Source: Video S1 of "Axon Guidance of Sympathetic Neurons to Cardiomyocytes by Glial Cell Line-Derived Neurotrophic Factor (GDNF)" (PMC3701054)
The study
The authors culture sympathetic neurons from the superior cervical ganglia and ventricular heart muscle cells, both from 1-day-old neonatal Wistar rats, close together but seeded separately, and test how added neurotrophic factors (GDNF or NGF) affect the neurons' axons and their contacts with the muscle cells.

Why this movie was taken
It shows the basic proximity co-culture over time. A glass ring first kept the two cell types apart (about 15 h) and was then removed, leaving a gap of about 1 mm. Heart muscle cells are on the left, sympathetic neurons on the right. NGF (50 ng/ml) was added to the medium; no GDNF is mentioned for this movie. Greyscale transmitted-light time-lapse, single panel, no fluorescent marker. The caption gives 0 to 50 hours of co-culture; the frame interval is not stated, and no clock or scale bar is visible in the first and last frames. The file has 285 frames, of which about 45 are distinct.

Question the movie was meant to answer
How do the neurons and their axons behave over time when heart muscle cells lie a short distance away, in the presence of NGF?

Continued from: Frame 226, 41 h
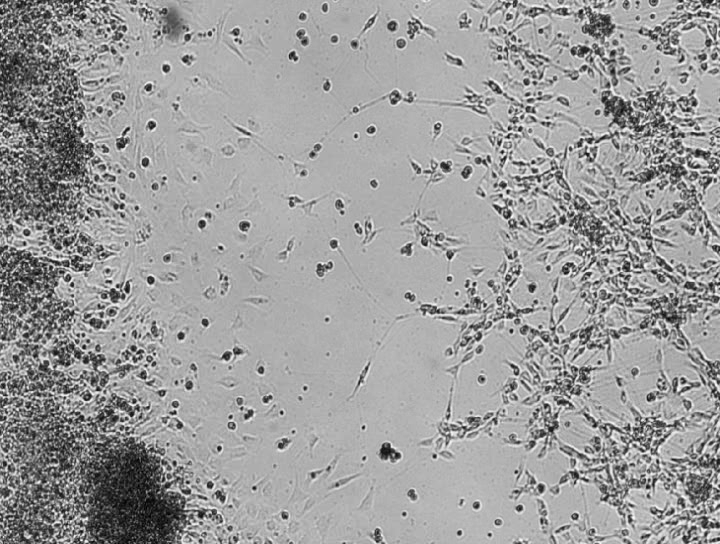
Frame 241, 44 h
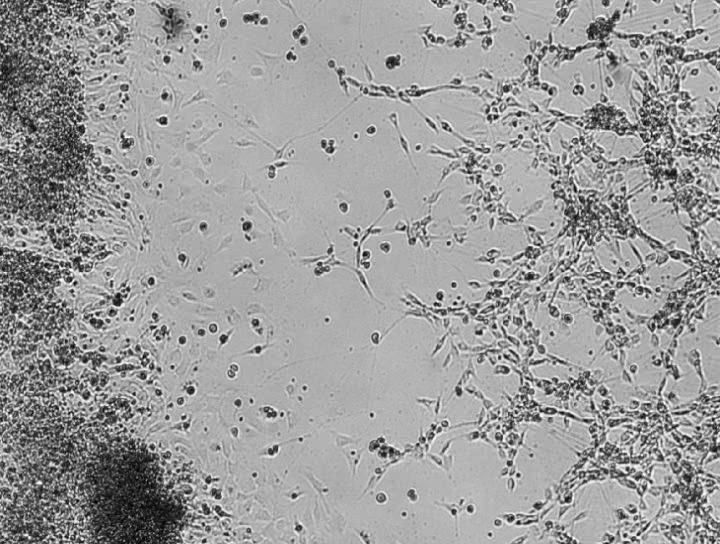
The neuronal side has rebuilt its leading chains and now appears to touch the heart-side outgrowth. Elongated cells again line the upper chain, so stretching or temporary retraction explains its thinning at 41 h better than degeneration. From it, a fine straight process ends at or beside a branched, fibroblast-like cell from the heart side. This looks like contact, but which side extended the process is unresolved, and the muscle remains distant.

Below, the collapsed second chain is replaced by a branched one reaching about three-fifths of the way across, probably incorporating cells already in the gap. The middle outpost's spindle cell is gone; a round cell, perhaps the same one, is tethered to the front, and a very faint process curves from near it roughly a quarter of the gap toward the heart. No cell bodies lie along it, and it ends about 70 µm beyond the thread seen at 41 h. It is probably the same process, still extending at about 25 µm per hour and now some three-quarters of the way across, which makes it a strong axon candidate. Other fine threads leave the same place in different directions.

Behind, cells have gathered into denser clumps and cords around clearer spaces, again suggesting adhesion and tension. The lower chain has reached a dark clump in the gap.

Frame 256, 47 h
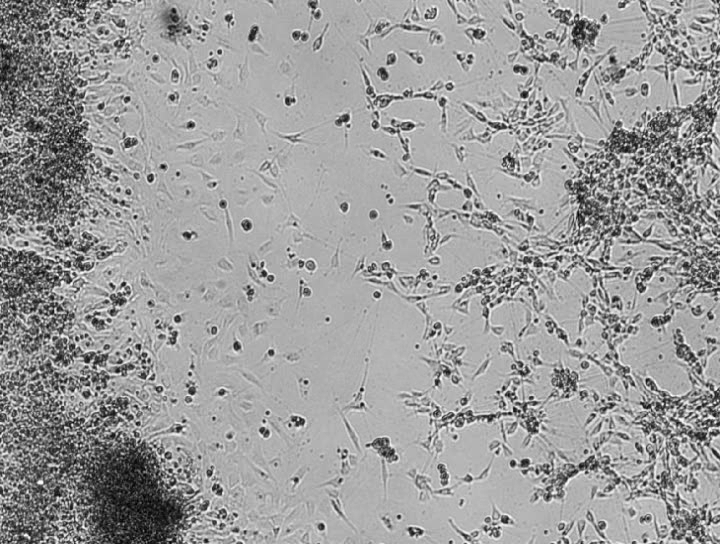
The neuronal clumps are fusing into one large aggregate while the chains ahead fragment. Two upper clumps and the cords between them have merged into a broad, dense mass set back from the front, with fine straight processes fanning from its heart-facing edge. Adhesion between cell bodies and tension along their links probably drove this. The upper chain's leading end has drawn back slightly and broken into short groups, and the lower chain has lost its link to the dark clump in the gap, so detachment may be the cost of compaction.

The apparent contact survives in altered form: the branched heart-side cell now sends a process to a small dark cell, from which a faint line seems to continue to the chain's remnant.

At the middle outpost, fine threads fan from beside a round cell. Some run along the front, one of them to a spindle cell. One still points to the heart, straighter than the curved axon candidate of 44 h and probably the same process under tension. It meets a small flat cell among the heart-side outgrowth, so this may be a second contact, though the thread is too faint to show whether it passes beneath.

Fibroblast-like cells keep populating the gap from the heart side, but no neuronal process visibly reaches muscle.

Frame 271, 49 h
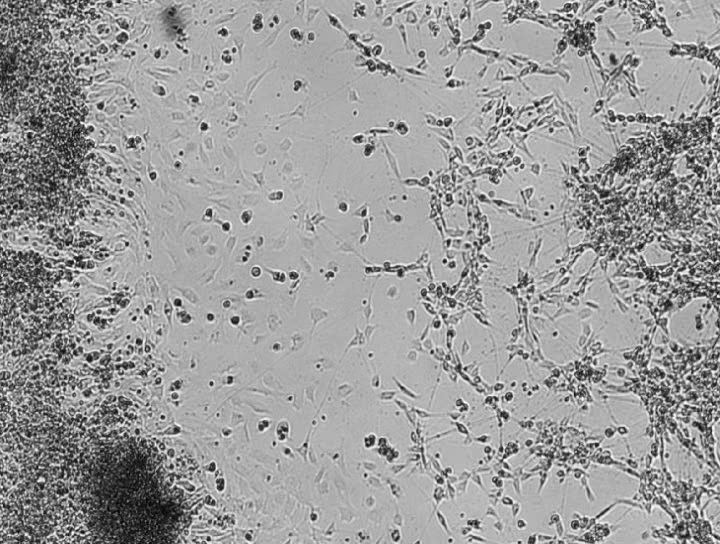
The sympathetic neurons are sorting into two zones, and one thin process now comes close to the heart sheet. The large upper mass has become continuous with the clumps below it, while many cells in front form a loose border roughly parallel to the front. Long, straight fine processes fan across the cleared space between them, probably axons or glial processes held under tension. Strong adhesion among neurons, with more motile glia or fibroblasts at the border, could produce this separation. The fragmentation at 47 h was partly reversible, since cells have regrouped into chains.

Below the middle outpost, a very fine, straight thread about 350 µm long crosses the fibroblast-like cells and ends a few tens of micrometres short of the piled-up heart sheet, nearly nine-tenths of the way across. It starts near small cells just ahead of the outpost and follows the direction of the axon candidate seen since 38 h, so it is probably that axon, grown on. A long fibroblast process remains possible, since the thread cannot be followed back to a neuron.

At the middle outpost itself, a short chain points toward the heart, and a faint process seems to link its tip to a branched, probably fibroblast-like cell. Higher up, another faint line joins a branched cell to the upper chain. Contact with muscle is still not visible, and innervation and attraction remain unproven.

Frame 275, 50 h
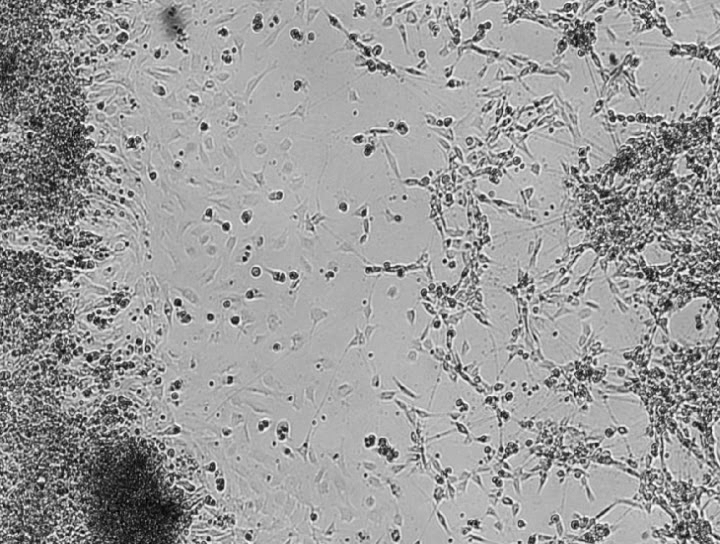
The neurons, their outposts and the heart-side cells show no visible change. Even the loose cells and faintest processes match, so this is the same recorded image held to the end of the movie. It therefore cannot show that the network has stabilised or that the apparent contacts persist.

The co-culture ends with a large neuronal aggregate behind a band of elongated cells, probably glia or fibroblasts mixed with neurons, and fine straight processes spanning the space between. Facing them, flat and spindle-shaped cells, probably cardiac fibroblasts, occupy much of the gap.

Over 50 h with NGF, the cell-laden chains repeatedly extended, retracted and regrouped, while a few very thin, bare processes, probably axons, advanced more steadily. One of these now ends just short of the heart sheet. The likely first contacts are with fibroblast-like cells, and no process can be followed onto muscle. Without an axon marker or a muscle-free comparison, neither innervation nor attraction can be established here.

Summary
Heart tissue normally supplies NGF, which acts through TrkA to keep sympathetic neurons alive and promote axon growth; here NGF was also in the medium. At 0 h the neurons sat in clumps and cords facing the heart sheet across bare substrate. Fine processes fanned from the clumps by 5 h. From 8 to 22 h, chains of elongated cells, probably glia or fibroblasts with some neurons, left the front, broke up and rejoined. Between 22 and 38 h, thin bare processes and tethered chains pushed toward the heart, the longest reaching about two-thirds of the way. Bare processes sometimes led and cell bodies later occupied their paths. This fits Schwann cells migrating along growing sympathetic axons in NGF-treated ganglia (PMC3241675, PMC3445819). One chain collapsed by 41 h. Neuronal clumps condensed from about 44 h and by 47 to 49 h formed a large aggregate behind a band of elongated cells, joined by fine straight processes. Flat, fibroblast-like cells spread from the heart margin and appeared to touch neuronal-side processes from 44 h.

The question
The movie answers this partly. With NGF, cell-laden chains advance and collapse repeatedly, but a few bare threads, probably axons, extend more steadily. One moved at roughly 25 to 35 µm per hour from 22 to 27 h, taking the gap as 1 mm and the images as evenly spaced, then faded. Another probably extended from 38 h and by 49 h ended a few tens of micrometres short of the heart sheet. No process can be followed onto muscle. Processes also run along the front and among the clumps, so attraction is not shown; open space could explain the net direction. Axons cannot be separated securely from glial or fibroblast processes, and no muscle-free or NGF-free comparison is included here.

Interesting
1. Bare threads keep advancing while neighbouring chains fail: one chain collapses between 38 and 41 h as a thread beside it probably lengthens. Chains may carry more tension than their anchorage can hold. The collapse is clear; that the thread is one axon is likely but not certain. Label neurons (tyrosine hydroxylase) and glia (S100), image every few minutes, and cut single strands by laser to measure recoil.

2. Neuronal-side cells separate into an aggregate and a band of elongated cells (47 to 49 h). Strong neuron-neuron adhesion, with more motile glia ahead, could cause this. In the paper's longer movie with GDNF-expressing muscle, the neuronal mass also draws back over days and leaves straight cords across the cleared space, so this is not peculiar to one dish. The separation is clear; the identities are a guess. Block N-cadherin or myosin II.

3. Fibroblast-like heart cells fill much of the gap and seem to be the first cells contacted (44 to 49 h). In adult rat heart, fibroblasts express far more NGF than muscle cells, and their medium makes neuron-like PC12 cells grow processes (PMC3828385). They could therefore guide axons, or hold them back from muscle. Their spread is clear; contact and function are uncertain. Deplete fibroblasts or seed them alone opposite labelled neurons, then compare axon reach and synaptic markers.

